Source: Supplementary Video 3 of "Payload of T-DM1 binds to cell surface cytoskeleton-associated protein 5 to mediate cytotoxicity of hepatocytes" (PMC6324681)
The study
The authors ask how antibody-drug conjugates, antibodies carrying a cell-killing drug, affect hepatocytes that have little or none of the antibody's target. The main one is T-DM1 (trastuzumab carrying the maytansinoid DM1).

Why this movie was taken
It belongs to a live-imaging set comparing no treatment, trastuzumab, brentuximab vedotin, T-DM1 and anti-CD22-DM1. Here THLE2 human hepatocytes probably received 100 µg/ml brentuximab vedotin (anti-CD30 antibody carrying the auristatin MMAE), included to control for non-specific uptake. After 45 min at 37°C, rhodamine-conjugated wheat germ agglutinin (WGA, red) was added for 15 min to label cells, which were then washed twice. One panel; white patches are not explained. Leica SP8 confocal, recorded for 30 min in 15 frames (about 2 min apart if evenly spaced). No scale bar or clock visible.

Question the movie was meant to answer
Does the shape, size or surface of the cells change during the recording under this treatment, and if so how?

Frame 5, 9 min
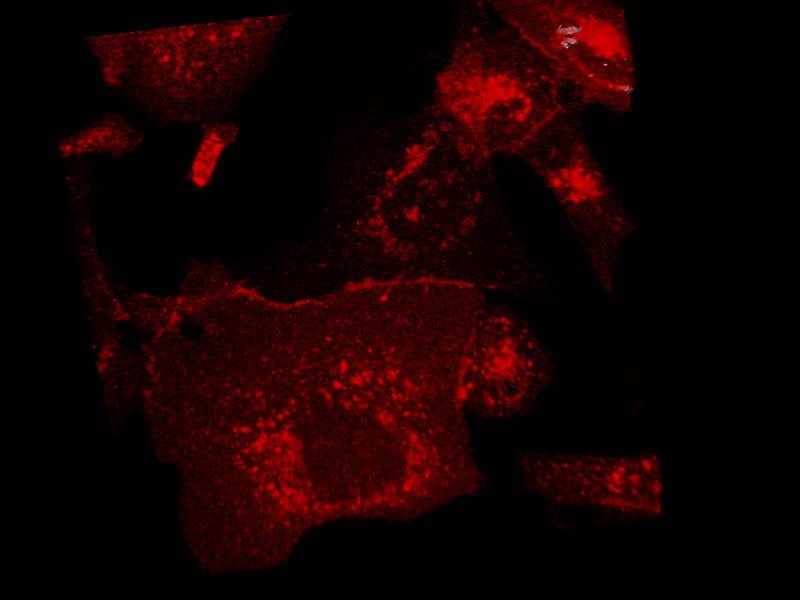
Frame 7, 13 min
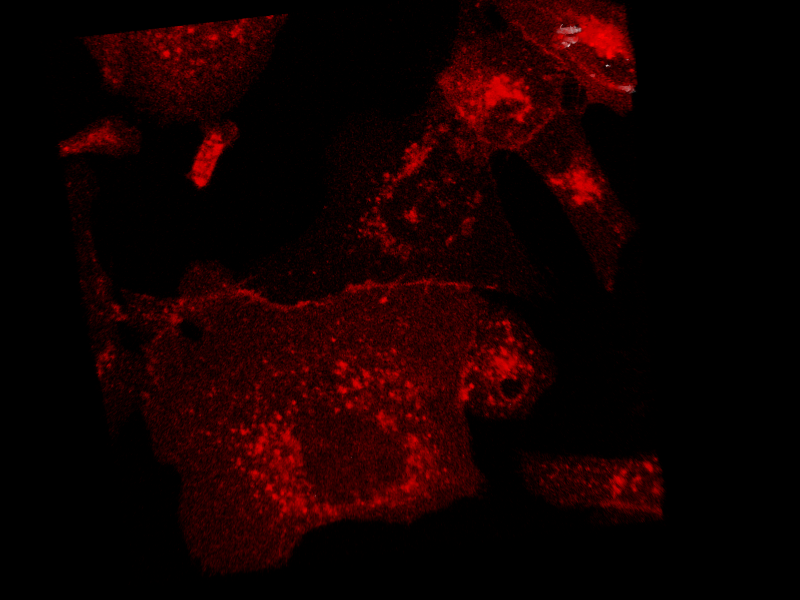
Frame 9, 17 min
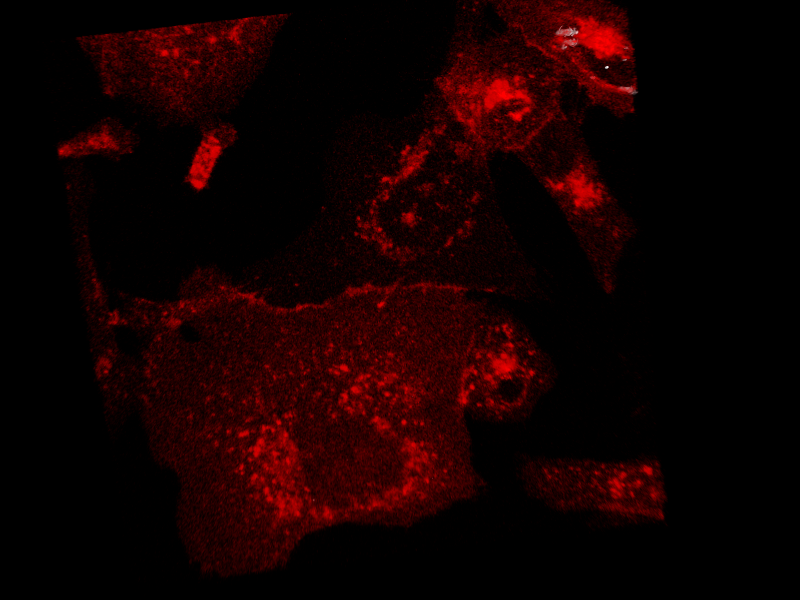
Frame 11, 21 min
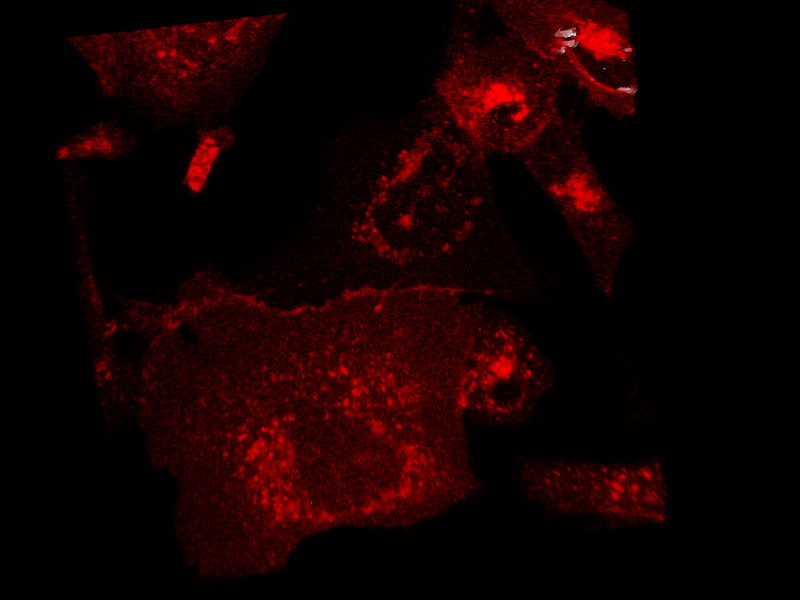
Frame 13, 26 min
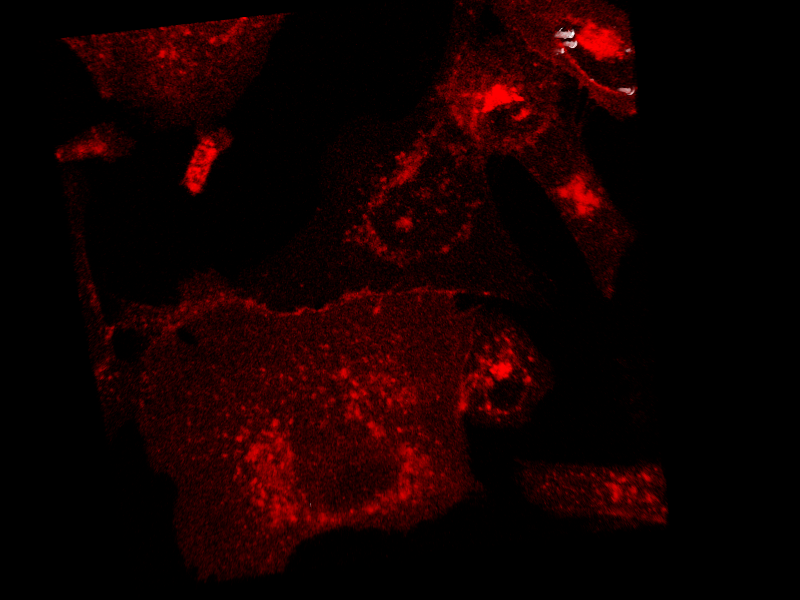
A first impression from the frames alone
A single WGA-rimmed cavity appears in one cell and grows for about 20 min before levelling off. Frames show curved WGA lines outlining a small area from the start, a dark spot at 9 min, a closed labelled ring at 11 min, a nearly black disc at 13 min, then slower growth to 26-30 min, with WGA puncta around its rim. Known: macropinosomes and swollen endosomes have labelled membranes and, after washing, an unlabelled lumen. Inference: a fluid-filled vacuole fed by endosome fusion fits the early closed ring, a start well before the large cell's nuclear region darkens, and a size much smaller than the large cell's nuclear region. A cap of this cell's own nucleus coming into view, or a hole through the cell, remains possible. If it is a vacuole, it would be a route for target-independent antibody uptake, but one cell cannot link it to the drug.

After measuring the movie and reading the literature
Growing dark hole is probably the cell's nucleus
A dark disc does appear and enlarge inside one small liver cell, but without a nuclear dye it is best read as the cell's own unstained nucleus being uncovered, because a neighbouring cell's nuclear region and three nucleus-like regions in the trastuzumab control also darken or open up during recording.

The tests that would settle identity, a nuclear dye, z-sections or a fluid tracer, cannot be run on these files. What follows is one cell and an inference.

The dark disc is real. No closed dark area is segmented before 9 min; a spot then appears, reaches about half its final area by 13 min and levels off near 420-450 px from 24 min. It moves with the cell, is rimmed by WGA and lies against the bright perinuclear cluster. General dimming is far too small to cause it.

A vacuole is not the simplest identity. This cell shows one internal dark compartment, lying where a nucleus would be expected, beside clustered labelled membranes. A vacuole would need the nucleus to stay hidden. The final rim, roughly 9-10 um by my scale estimate, is large for a macropinosome and ordinary for a nucleus.

Similar uncovering occurs elsewhere. In the same movie 2 of 4 nuclear regions examined open up: this one and the large cell's, 569 to 2948 px over frames 13-15. The other two already show a dark area at the start and do not newly open. In the trastuzumab control, which carries no drug, three hand-picked nucleus-like regions darken or open, although one was partly dark at frame 1 and another only dimmed within a near-saturated cell. That is 1 of 4 other movies; the untreated one shows a stable nuclear region and the two DM1 movies could not be tested cleanly.

The movies are tilted, clipped views and the published stills are mirror-reversed. By eye, the large cell's nuclear region is dark at 0 min in the stills but not in the movie, so darkness seems to depend on section or face. Axial shift or thinning label would explain this; neither was measured. Rising contrast in three cells fits, with the caveat that the disc itself raises it in this cell.

Evidence against me: the large cell opens some 15 min later, the small disc is darker, and its rim may widen. The cap-shaped growth fit misses the plateau and is not used as support.

I put the nucleus at about 76% and a vacuole at about 15%. The source paper's Fig 6A shows the hole at 30 min without comment and says this treatment failed to change morphology. Nothing here bears on antibody uptake. The message is a caution: in these movies, do not score growing dark discs as vacuoles without a nuclear marker.

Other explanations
Vacuole or macropinosome enlarging, about 15%. For: near-black interior, WGA rim, rounded form, widening rim, decelerating growth. Against: it needs a hidden nucleus; rim of 9-10 um is large for a macropinosome (established knowledge); nuclear regions elsewhere are uncovered similarly. Fusion is untested: 2-min frames could miss it, and there is no fluid tracer. | Loss or internalisation of label above a nucleus without axial shift: same identity as the best reading, included in its 76%. | Hole through the cell, about 4%: disc signal 8-16 against 0-1 in empty field speaks against it, though scattered light could contribute. | Invagination or gap between cells, about 3%: the disc is inside the outline in the rendered view; not testable in z. | Display or compression artefact, about 2%: 11 consecutive frames, moves with the cell, hole also in Fig 6A at 30 min.

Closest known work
Nearest: PMC6324681, the source (opened by keyword; Fig 6 viewed): same cell and hole in Fig 6A at 30 min, not discussed; vacuolization reported only for T-DM1 in another cell line. Left as new: only the time course of one disc and a caution about reading it; no new biology. Others opened by passages: PMC5943362, thermal drift and cell motion in z defeat a single focal plane in time-lapse (same possible cause; yeast bright-field). PMC7290758, compact and nucleus-encircling Golgi in human cells (similar layout if the cluster is Golgi, which is unproven). PMC5710917, WGA causes vacuolation in cervical carcinoma cells at 24 h (same lectin, much longer). PMC10803372, rapid reversible late-endosome/lysosome vacuolation from combined PIKfyve and p38 inhibition (known kind for the rival; no ADC). PMC12292500, not opened, search abstract only: macropinocytosis as non-selective uptake.

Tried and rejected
Global bleaching as sole cause: rejected (large-cell cytoplasm down about 20%, disc down to about 0.24-0.53 of adjacent cytoplasm). Lateral drift: rejected, disc moves with the cell. Fixed rim merely emptying: drift-corrected profile gave a rim at 19-21 px from frame 7, but free fits gave 13-14 then 18-20 px, so not used. Cap-shaped growth: dropped as support, weak and misses the plateau. Small-cell area depends on mask (about 6200-8700 px), so nucleus/cell ratios not used. Axial shift itself: not measurable, no z-stack. Census of all nuclei in all movies: not done. White patches lie far from this cell and were not pursued.

